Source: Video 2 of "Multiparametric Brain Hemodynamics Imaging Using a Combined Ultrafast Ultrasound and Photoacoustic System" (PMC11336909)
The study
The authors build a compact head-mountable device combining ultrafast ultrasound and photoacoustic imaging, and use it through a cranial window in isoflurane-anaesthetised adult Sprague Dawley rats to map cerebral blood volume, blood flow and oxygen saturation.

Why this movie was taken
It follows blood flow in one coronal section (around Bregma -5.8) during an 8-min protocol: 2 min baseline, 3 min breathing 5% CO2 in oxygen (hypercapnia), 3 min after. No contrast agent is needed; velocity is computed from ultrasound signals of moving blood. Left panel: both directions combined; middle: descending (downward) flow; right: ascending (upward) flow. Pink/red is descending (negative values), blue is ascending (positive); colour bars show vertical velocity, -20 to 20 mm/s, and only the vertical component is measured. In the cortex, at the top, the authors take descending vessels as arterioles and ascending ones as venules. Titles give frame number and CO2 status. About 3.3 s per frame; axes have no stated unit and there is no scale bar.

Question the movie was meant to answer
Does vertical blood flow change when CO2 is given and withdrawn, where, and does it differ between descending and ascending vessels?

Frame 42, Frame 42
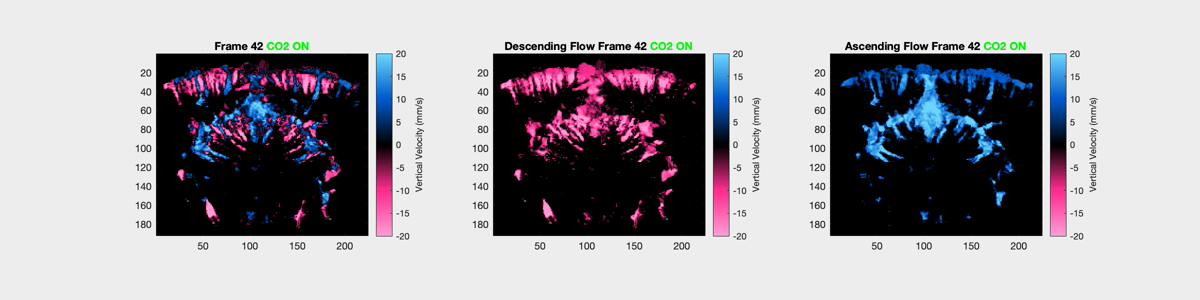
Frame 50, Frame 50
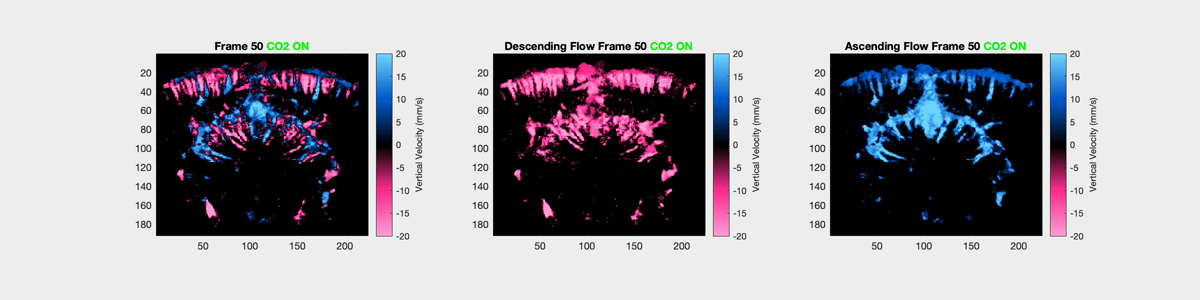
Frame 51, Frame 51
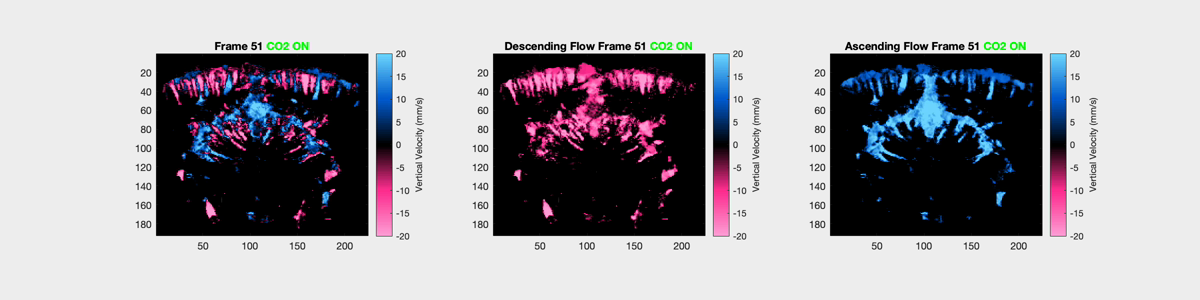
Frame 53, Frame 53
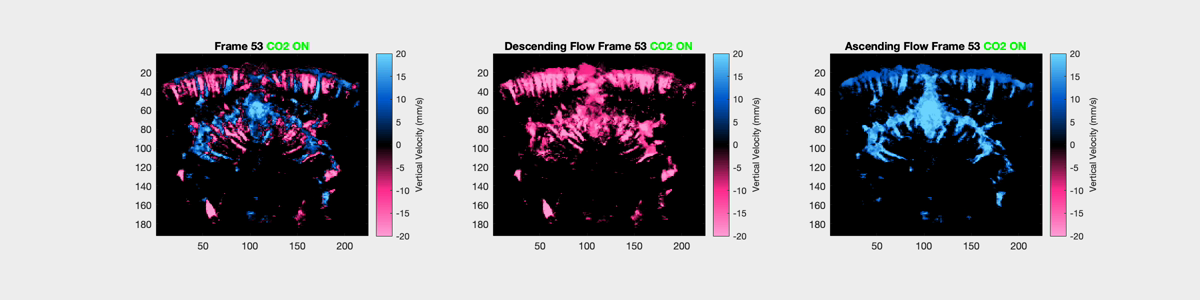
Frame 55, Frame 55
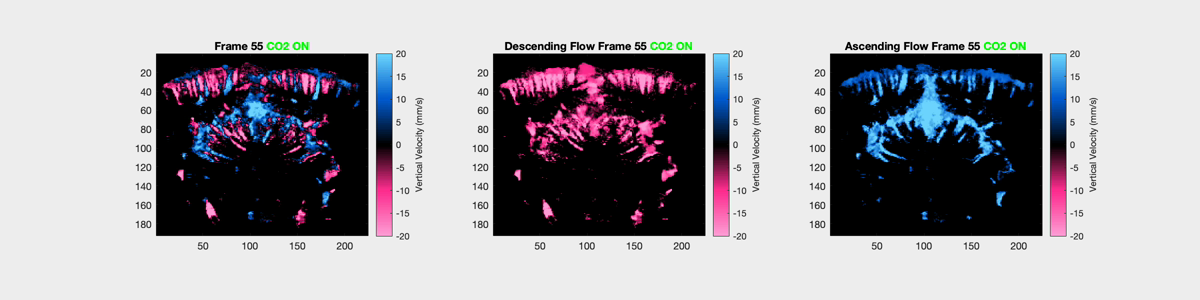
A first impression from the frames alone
Deep basal descending vessels shrink during CO2 and regain length afterwards, opposite to the cortex. Seen in frames: the basal vessels are long and continuous at rest, shorter or broken into dots from about frame 42 through CO2, and mostly continuous again by about frames 105 to 120. The loss does not follow the fast cortical swings, which argues against a display mask rescaled to the brightest cortical signal in each frame. Possible readings (inference): diversion of flow toward the dilated dorsal territories; blood so fast that the vertical velocity wraps or averages out; loss of deep signal from stronger breathing motion. Simple wrap-around should show as opposite-direction signal in the same place, and no obvious new ascending vessel appears there. Speeds near the limit could instead cancel.

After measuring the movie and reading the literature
Some deep brain vessels lose ultrasound signal during CO2
In one rat breathing CO2, 8 of 13 deep vessel segments, carrying flow in either direction, lost a fifth or more of their ultrasound flow map within about half a minute and largely regained it afterwards; whether blood there became too fast for the method or truly decreased cannot be told from the movie.

The cause cannot be settled here: that needs raw spectra, faster pulsing, physiological records and other animals. What can be settled is what the movie shows in one rat.

Carbon dioxide dilates brain vessels and raises flow, and cortex and tectum respond accordingly. At the brain base part of the vasculature does the reverse. All three descending vessels named by the first reader shrink: left by about 20%, right by about 25%, and the winding one by more than half, and they largely return. Counting every deep segment, 8 of 13 lose a fifth or more of their map, 4 of 7 descending and 4 of 6 ascending; 5 barely change. So the effect is neither limited to descending flow nor a uniform loss with depth. The image does not shift.

The blood-volume movie of the same run supports this: power falls in 6 of the 8 losing segments and in none of the 5 spared. It shares raw data, so it is a second readout, not a repeat. The match is imperfect. In the winding vessel power falls little and does not recover although the map does, and one losing ascending segment gains power.

Basal loss is half complete by frames 40-46, like the tectal response. Cortical descending flow and blood volume follow about ten frames later, but cortical ascending area overlaps with the base. Diversion is therefore not excluded by timing.

My leading reading, at about 40%, is that blood speeds up and the method under-detects it. Seven angles summed over 525 microseconds at 15 MHz should lose power steeply above 30 mm/s, as described elsewhere, and in the dorsal midline measured speed rises while power falls. Much counts against it: displayed speed falls in 7 of 8 losing segments and rises in none, no reversed signal appears, baseline speed predicts nothing at depth and power falls where displayed speed falls, and my simulation does not produce the slowing. A real decrease, about 30%, fits those speeds at face value and has a parallel in tracer imaging of large rat vessels. Filtering with stronger breathing, about 20%, is untested.

The paper reports falling signal in sagittal sinus and ventricle and treats it as biology; I found no account of the basal vessels in the passages and figures seen, and supplementary pictures could not be opened. The finding extends a known kind of result to some deep vessels, with its cause open.

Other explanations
1. Real fall of flow or moving blood in some basal vessels (diversion, constriction, venous emptying), about 30%. For: displayed speed falls in 7 of 8 losing segments and power in 6 of 8; both flow directions; a tracer method saw opposite-sign change in large vessels. Against: 5 of 13 neighbours spared, 3 of those with higher speed; large inflow and outflow vessels would be expected to carry more in hypercapnia (general knowledge). Cortical arteriolar dilation comes about 10 frames later, but cortical ascending area overlaps in time, so diversion is not excluded by timing; the tectum changes together with the base. 
2. Fixed-rank clutter filter plus stronger breathing motion removing more blood signal, about 20%. For: first nine or ten ranks always removed; can act unevenly on vessels. Against: spared neighbours; no image shift, though motion within the 79 ms acquisition cannot be seen. 
3. Attenuation by fuller overlying tissue, about 5%. Against: vessel-selective, dim deep background +3% (weak, mostly noise). 
4. Less red-cell backscatter at higher shear, or another cause, about 4%; untested. 
5. Display mask rescaled per frame, about 1%. Basal area does not follow fast cortical swings and rCBV, defined per pixel, falls too.
Simple wrap-around is not supported.

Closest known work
Nearest: PMC11336909 (source, opened): same run, negative rCBV in sinus and ventricle under CO2. New here: 8 of 13 deep segments, both directions, with the time course. 
PMC10461175 (opened in passages): rat hypercapnia, magnetic particle imaging; large-vessel regions respond less and with opposite sign to tissue. Same direction, by a tracer not a Doppler signal; coarse resolution, contamination noted by its authors, no single vessels or flow direction. 
PMC5999343 (opened in passages): compounding lowers the velocity limit and loses signal from moving scatterers. Same proposed mechanism; no CO2 test. 
PMC7509671 (opened in passages): parent velocimetry method; power Doppler depends also on attenuation, clutter rejection and flow speed. 
PMC9039668 (opened in passages): red-cell velocity in cortical vessels; nothing on basal vessels in the passages seen. 
PMC5988288 (listing only, not opened): regional rat CBV under CO2.

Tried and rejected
Opposite-direction replacement (none). Drift (0.1 px or less). Per-frame mask. Uniform depth loss (5 of 13 spared). Basal loss preceding all cortical change: rejected, cortical ascending area overlaps. Power loss as a full account of the map: rejected for the winding vessel, and the right upper ascending segment loses 31% of area while rCBV there rises 9 points (registration of the two movies is approximate, correlation 0.52, a check, and neighbours mix). Baseline speed as predictor (no). Power does not recover cleanly everywhere: right main -7%, left lower -3%, left upper overshoots +15% after CO2. Greyscale CBV differences discarded because the panel appears renormalised. Lead not explained: a deep midline vessel nearly vanishes in CO2 and overshoots afterwards (descending 9, 1, 66 px). Searches returned no paper on basal Doppler loss under CO2; they match titles and abstracts only.

